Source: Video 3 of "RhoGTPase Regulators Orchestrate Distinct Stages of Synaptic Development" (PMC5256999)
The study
The authors knock down or express proteins that switch RhoGTPases on or off, mainly in cultured rat hippocampal neurons, and look at dendritic spines. One of them, ARHGAP23, was predicted from its sequence to be a GAP (a protein that inactivates RhoGTPases), but its cellular function was unknown. They turned to migratory CHO.K1 cells (Chinese hamster ovary), where actin organization and cell-substrate adhesions are easier to see.

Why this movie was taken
It shows a live CHO.K1 cell expressing added ARHGAP23-GFP (green, labelled GAP23) together with paxillin-mCherry (magenta), a marker of adhesions; overlap looks white. A separate movie shows a control cell with paxillin-mCherry only. The cell was plated on fibronectin and imaged by TIRF microscopy, which shows only the part of the cell close to the glass, within about 1 hour of plating. Single panel, 61 frames, 10 s apart by caption and clock (the methods say 5 s), 0 to 600 s. Scale bar 10 µm.

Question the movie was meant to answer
In a cell expressing ARHGAP23-GFP, where are the adhesions, what size and shape are they, and how do they change over time?

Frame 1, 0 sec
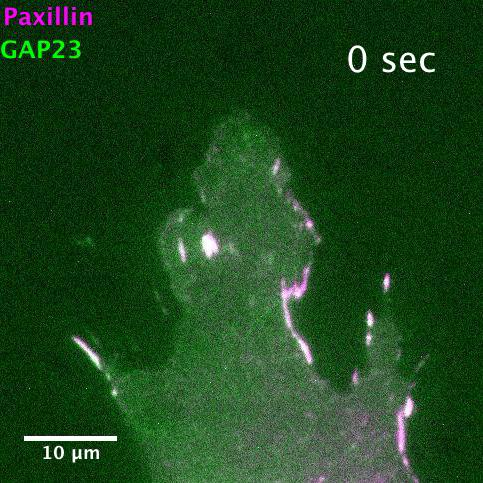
This CHO.K1 cell is settling onto fibronectin, which its integrins bind from below. Inside the cell, integrin clusters recruit paxillin and other adaptors that connect them to actin. In migrating cells generally, Rac-driven actin assembly pushes a lamellipodium forward over small nascent adhesions, which either disassemble within a minute or so (PMC7746844) or elongate under RhoA-driven myosin tension. A GAP speeds GTP hydrolysis and turns RhoGTPases off, so extra ARHGAP23 could shift this balance; which GTPase it acts on cannot be read from this movie.

At this moment the cell holds the glass mainly at its margins. Paxillin forms a chain about 11 µm end to end beside the base of the broad front lobe, streaks of several micrometres along the narrow lateral projections, and, inside the side lobe, one compact plaque of about 2 by 3 µm beside a 3 µm streak. The rest of the footprint has almost none, and the lobe's far tip, close enough to the glass for TIRF, carries only faint paxillin, so it is probably a thin, weakly anchored protrusion. ARHGAP23-GFP is diffuse over the footprint but also overlaps paxillin at several adhesions, strongly in the plaque. The upper end of the chain is just as rich in paxillin but has little ARHGAP23, so simple bleed-through cannot explain the overlap and ARHGAP23 probably concentrates at some adhesions more than others. Whether the lobe is advancing and these adhesions are stable needs later frames.

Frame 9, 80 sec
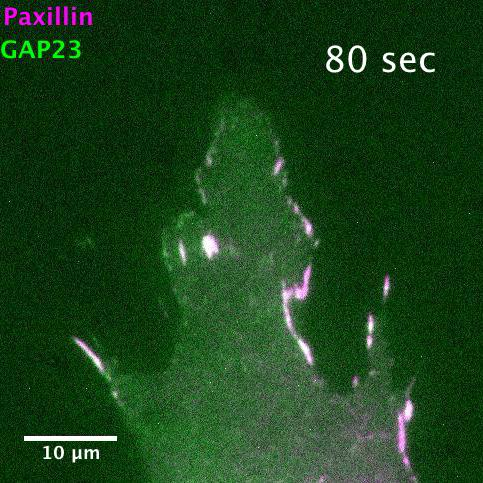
The front lobe is advancing while the cell reinforces its flanks. The tip's contact with the glass moves forward about 1.5 µm in 80 seconds, roughly 1 µm/min, and the lobe tapers as its sides fail to spread. Actin polymerization probably drives this, although TIRF could also report membrane already extended above the glass settling onto it.

Paxillin builds up along those sides: faint marks on the lobe's left margin sharpen into a row of small adhesions by about 40 seconds, and the spots on the opposite margin become a more continuous streak. The extreme tip still lacks strong paxillin, so new adhesions are being strengthened behind and beside the protrusion, perhaps as actin bundles along the edges pull on them.

Elsewhere the cell gives up ground. The side lobe loses about a tenth of its contact and the right projection about a quarter, so membrane there withdraws or lifts between adhesions. The plaque stays in place. The adhesions on the projections are less rigid: the left streak shifts about 0.4 µm toward the cell body, and the outermost right streak lengthens inward while its outer end stays put, as expected if inward tension pulls on them. The upper part of the long chain gains roughly a third more paxillin, so it is still assembling. ARHGAP23-GFP still overlaps the plaque.

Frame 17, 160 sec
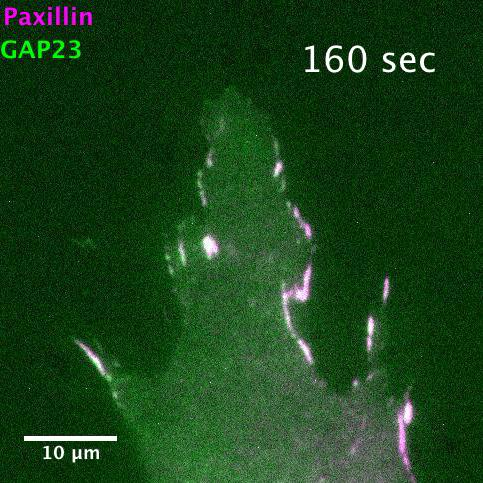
The cell keeps extending its front, but growth shifts to one side of the tip. The contact edge gains about 1 µm, slower than before, and from about 110 seconds a thin sheet spreads 1 to 1.5 µm past the upper-left adhesions, leaving their topmost streak inside the footprint. That streak keeps gaining paxillin until about 120 to 140 seconds, when the sheet has already passed it, then dims and turns diffuse. Local actin assembly probably pushes the membrane past this site, and the adhesion starts to weaken once it no longer marks the edge.

Meanwhile the side lobe goes on losing peripheral contact: its outer rim dims and small elongated marks remain. The plaque beside it holds its place but has lost roughly a fifth of its paxillin since the start and is slightly smaller. The upper part of the long chain thickens further, so loss and growth run side by side in one cell and bleaching alone cannot explain the plaque's decline.

On the left projection, paxillin thins at the outer end and the whole streak slides about another 0.4 µm toward the cell body, probably under tension. On the right projection the paired inner spots draw together into one streak. ARHGAP23-GFP still overlaps the plaque and several edge adhesions, so its presence there does not by itself dictate turnover.

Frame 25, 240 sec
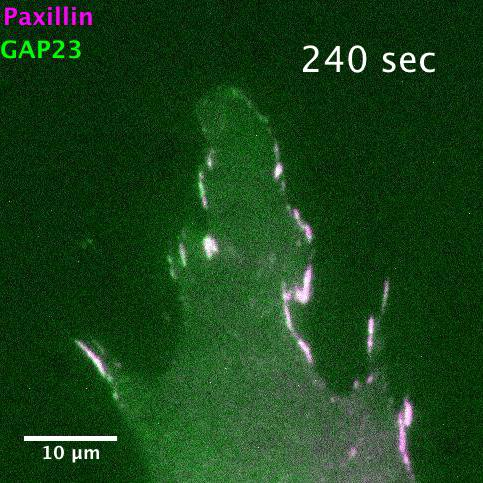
The cell's front has nearly stopped lengthening and is rounding off instead: the tip gains only about 0.3 µm in 80 seconds, while its shoulders fill out into a blunt cap. Actin assembly probably now pushes over a broader arc, or membrane tension and weak anchorage limit further extension.

The faint paxillin streak that the new sheet overtook falls to about a quarter of its peak by 240 seconds, so this adhesion disassembles without maturing, as is typical of nascent adhesions that never come under sustained tension. The left flank does the opposite: its row of beads joins into one streak about 4 µm long with roughly three times the paxillin and a matching rise in ARHGAP23-GFP, which is adhesion maturation along a stable edge.

From about 210 seconds a thin line carrying both paxillin and ARHGAP23 forms along the right side of the cap and its apex. The two rise together within 10 to 20 seconds, so this is probably a row of young adhesions, although a closely apposed margin could brighten both markers.

The plaque keeps its place but is down to about 60% of its starting paxillin. The upper chain is still growing, and the left projection's streak stops sliding. The outermost adhesion on the right projection lengthens inward to nearly 4 µm while its peak paxillin falls by a third, so it is being drawn out or remodelled.

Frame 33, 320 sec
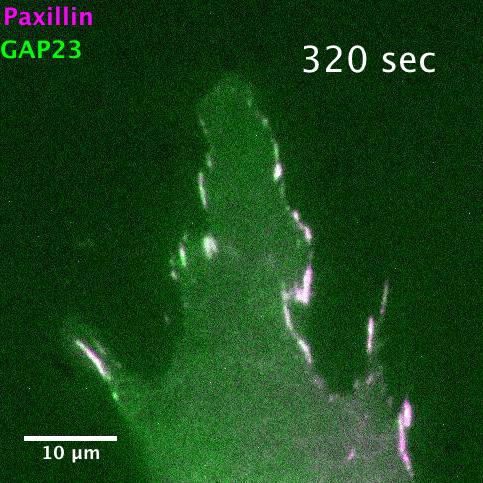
The cell's front resumes forward growth, so the earlier stall was a pause. The contact edge gains about 1.2 µm, mostly after 270 seconds, as a narrower new apex pushes out of the cap while the right shoulder also moves out slightly. Renewed actin assembly probably drives this, although membrane settling onto the glass could contribute.

The young adhesions on the right shoulder strengthen: the most prominent one doubles in both paxillin and ARHGAP23-GFP, and a faint mark appears on the cap's left margin. They lie beside and behind the advancing tip, which still has little paxillin.

Further back on the left flank, the small upper adhesion fades to roughly half while the longer streak below persists. The plaque keeps its place and continues to shrink, to about half its starting paxillin, while the upper chain does not dim, so this is disassembly rather than uniform bleaching.

A new protrusion starts on the left projection. From about 260 to 280 seconds a faint ARHGAP23-bearing sheet spreads 2 to 2.5 µm ahead of the fixed streak. Beyond the streak paxillin stays faint and diffuse, but the streak itself gains about a quarter more paxillin and a short second streak beside it brightens. The anchors are reinforced at the base of the protrusion, not at its edge.

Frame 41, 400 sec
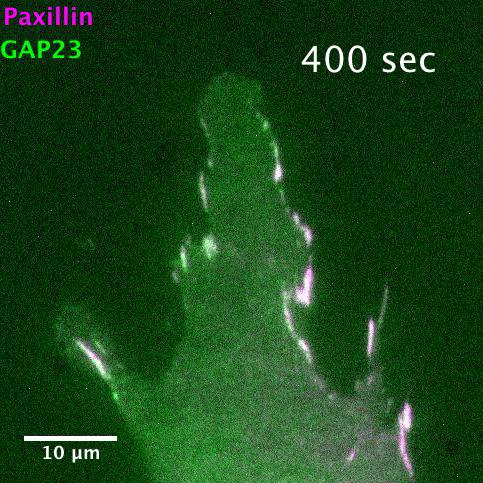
The cell stops advancing its front and spreads sideways instead. The tip's contact gains almost nothing in 80 seconds, but from about 340 seconds its right shoulder bulges outward by roughly 0.5 to 1 µm. Actin assembly has probably shifted to that side, since the new sheet has little paxillin. The uppermost young mark on that shoulder fades to near background by 400 seconds as the sheet passes it.

The adhesions just behind it mature. The next shoulder spot becomes brighter in paxillin and brighter still in ARHGAP23-GFP, and the main right-flank adhesion extends toward the tip from about 2 to 3.5 µm. Overtaken marks are lost and marks along a stable flank grow, as seen earlier on the left side.

The left projection's sheet gains about another 1.4 µm and now reaches about 4 µm past its fixed streak, which confirms growing contact there, still without clear new adhesions at its edge.

The plaque stays in place while its disassembly quickens: only about a third of its starting paxillin is left, and ARHGAP23-GFP falls more slowly, so the site becomes relatively ARHGAP23-rich. The upper chain holds about twice its initial paxillin, so bleaching is an unlikely cause. On the right projection the outermost adhesion is now a long, thin strand whose outer end retreats toward the cell body, also with relatively more ARHGAP23 than early on. ARHGAP23 may outlast paxillin at weakening sites.

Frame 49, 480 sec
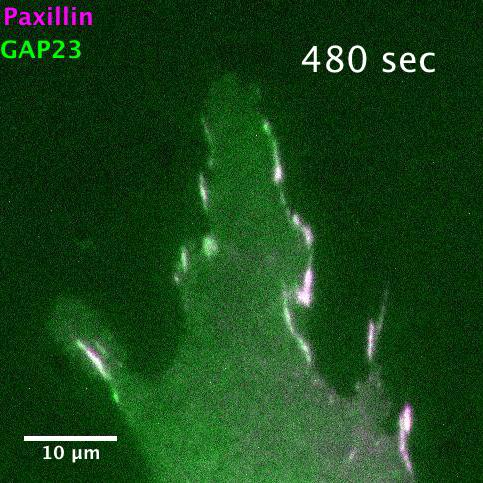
The cell's front loses close contact instead of advancing. The tip's edge draws back about 0.4 µm, the shoulder that bulged earlier thins, and by 470 to 480 seconds a notch splits the cap's dim edge. Actin assembly has probably slackened there, letting the weakly anchored sheet lift or retract; TIRF cannot tell which. The right-shoulder bulge was therefore short-lived.

Just behind the cap, the flanks hold. The right flank keeps an unbroken paxillin streak of about 3.5 to 4.5 µm, with one separate ARHGAP23-rich spot ahead of it, and the mark on the cap's left margin remains as a thin streak. Adhesions that carry ARHGAP23-GFP can thus elongate and persist as well as weaken, probably along edge actin bundles under tension.

The left projection's sheet gains roughly another 1 µm past its fixed adhesion, so protrusion is local, not stopped cell-wide. The right projection keeps retracting: its outer strand dims and its outer end moves 1 to 2 µm toward the cell body, so it now lies alongside the inner adhesion. The small paxillin mark in the interior nearby fades too, consistent with disassembly. The plaque stays in place but goes on shrinking, to about a quarter of its starting paxillin, and remains rich in ARHGAP23 relative to what is left.

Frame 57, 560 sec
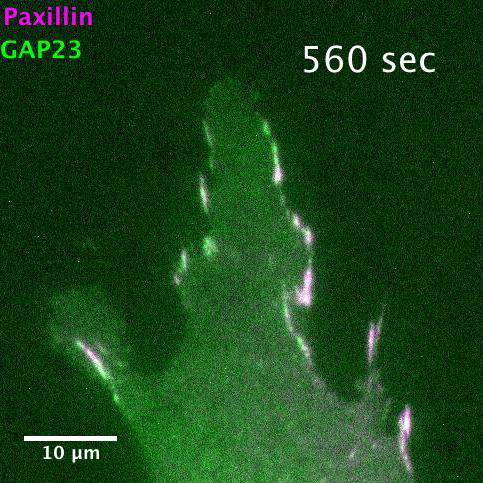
The cell's front keeps losing contact while its left projection spreads, so protrusion has moved away from the old leading tip. The tip's edge draws back by 0.2 to 0.5 µm and the right shoulder's notch deepens, leaving a small patch of membrane beside a narrower cap. This part never acquired strong paxillin, and weak anchorage probably lets it lift or retract once actin assembly slackens.

The flank adhesions just behind hardly move, so the loss of contact stops roughly where paxillin-rich sites begin. The right streak even strengthens, reaching about 4 µm with more paxillin along its forward half. ARHGAP23-GFP is distributed along it more unevenly, in spots, so the two proteins do not fill the adhesion in the same way.

The left projection's sheet fans out by about another 1 µm, both forward and toward the main lobe. Its paxillin streak stays fixed at the base. Beneath the sheet there is only faint diffuse paxillin, with at most a weak spot or two near its outer margin.

The plaque loses ARHGAP23-GFP as well and is down to about a sixth of its starting paxillin, so ARHGAP23 outlasts paxillin there but not indefinitely. The right projection's outer strand shortens to about 2 µm as its outer end keeps retreating, while the brighter inner adhesion remains and creeps slowly toward the cell body.

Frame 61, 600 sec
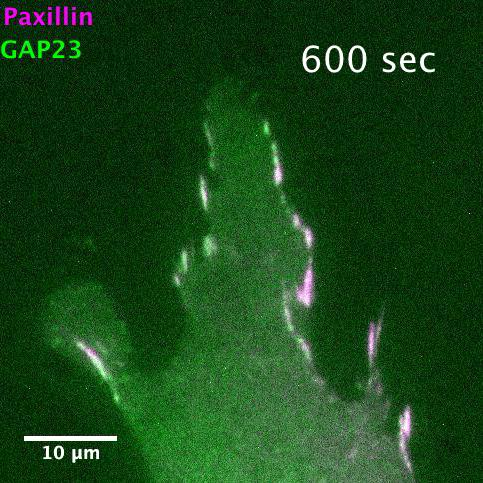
The cell continues to trade contact at its old front for spreading on the left projection. The front cap stays dim and fragmented, and it weakens further only at the last time point, which is too brief to count as a trend; membrane there is probably lifting off the fibronectin or being pulled in. The left sheet gains another 0.3 to 0.5 µm along its rounded edge, consistent with continued actin-driven protrusion. Its paxillin streak stays at the base, and a faint cluster carrying both proteins now shows near the sheet's outer margin, possibly the start of new adhesions.

The flank adhesions hold still. The right one remains a continuous paxillin streak of about 4 µm with one separate spot ahead of it. The plaque changes little in this interval but keeps only about a sixth of the paxillin it had at the start.

Over ten minutes, this cell lets adhesions meet different fates by place. Those along the stable flanks of the front lobe elongate and strengthen, the plaque dissolves where it stands, those on the retracting right projection are drawn inward, and weakly anchored sheets come and go beyond them. Whether added ARHGAP23 causes this pattern requires comparison with control cells.

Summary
This cell grips fibronectin through paxillin-containing adhesions, probably linked to actin under tension, while actin assembly probably pushes sheets of membrane beyond them. From 0 to 320 s, the front lobe's contact advanced about 4 µm, with a pause near 240 s. It then bulged sideways (about 340 to 400 s), dimmed and notched by 480 s, and drew back slightly by 600 s. From about 260 to 280 s the left projection spread a sheet that reached roughly 6 µm past its fixed adhesion. The side lobe and the right projection lost about half or more of their contact, from the first minute on.

Adhesions had different fates. Flank streaks on the front lobe elongated and gained paxillin. The plaque stayed put but lost paxillin from the start, keeping about half at 320 s and a sixth at 600 s. The long chain's upper part nearly doubled its paxillin into a wedge by 400 s while its lower arm thinned. The side lobe's marks shifted inward by about 1 µm, and the right projection's outer streak was drawn out, then retreated 4 to 5 µm toward the cell body. ARHGAP23-GFP was diffuse and also concentrated at many adhesions. Its target GTPase cannot be read from this movie.

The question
Partly answered. In this cell, adhesions sit mainly along the flanks of the lobe and projections, with few inside the footprint and almost none strong at advancing tips (0, 320 and 600 s). Most are streaks, some with separate spots beside them. Single streaks are about 2 to 5 µm long, the initial chain about 11 µm, and the plaque about 2 by 3 µm. Several last the full ten minutes in place, others slide or dissolve. Small ones overtaken by advancing membrane fade (140 to 240 s, and about 400 s). Young marks on the right shoulder appear from about 210 s; those left at the flank persist and strengthen. The companion control cell also has lasting marginal streaks and a sheet poor in strong adhesions that later gains them at its edge, but it shows many more adhesions inside its footprint. One cell of each kind, with this one only partly in view, cannot show that ARHGAP23 causes the difference, and TIRF misses membrane away from the glass.

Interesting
1. ARHGAP23 and paxillin vary independently. Their ratio differs several-fold between adhesions, and it about doubles in the plaque as the plaque dissolves, while the chain's wedge stays paxillin-rich (320 to 600 s). Adhesions may differ in age, tension or composition, or ARHGAP23 may favour disassembly, although ARHGAP23-bearing flank adhesions grow. The difference is clear, its meaning uncertain, and unequal bleaching may contribute. Test with ratio imaging, bleaching controls, FRAP and myosin inhibition.

2. The left sheet spreads without clear new paxillin adhesions at its edge (280 to 600 s), apart from a faint cluster near its outer margin late on, while streaks at its base gain paxillin. Protrusion may be uncoupled from adhesion assembly, or nascent adhesions may be too faint to see. I am fairly sure of the spreading and unsure of the cause. Test with more sensitive paxillin imaging, labelled integrin and actin, and a GAP-dead ARHGAP23.

3. Contact loss at the front stops about where flank adhesions begin (480 to 600 s), whereas adhesions of the side lobe and right projection move inward as their edges withdraw. Larger or better-loaded adhesions may pin the edge, or tension may differ between regions. This is moderately supported. Test by laser-cutting edge actin bundles, traction force microscopy, and interference reflection imaging to separate lifting from retraction.

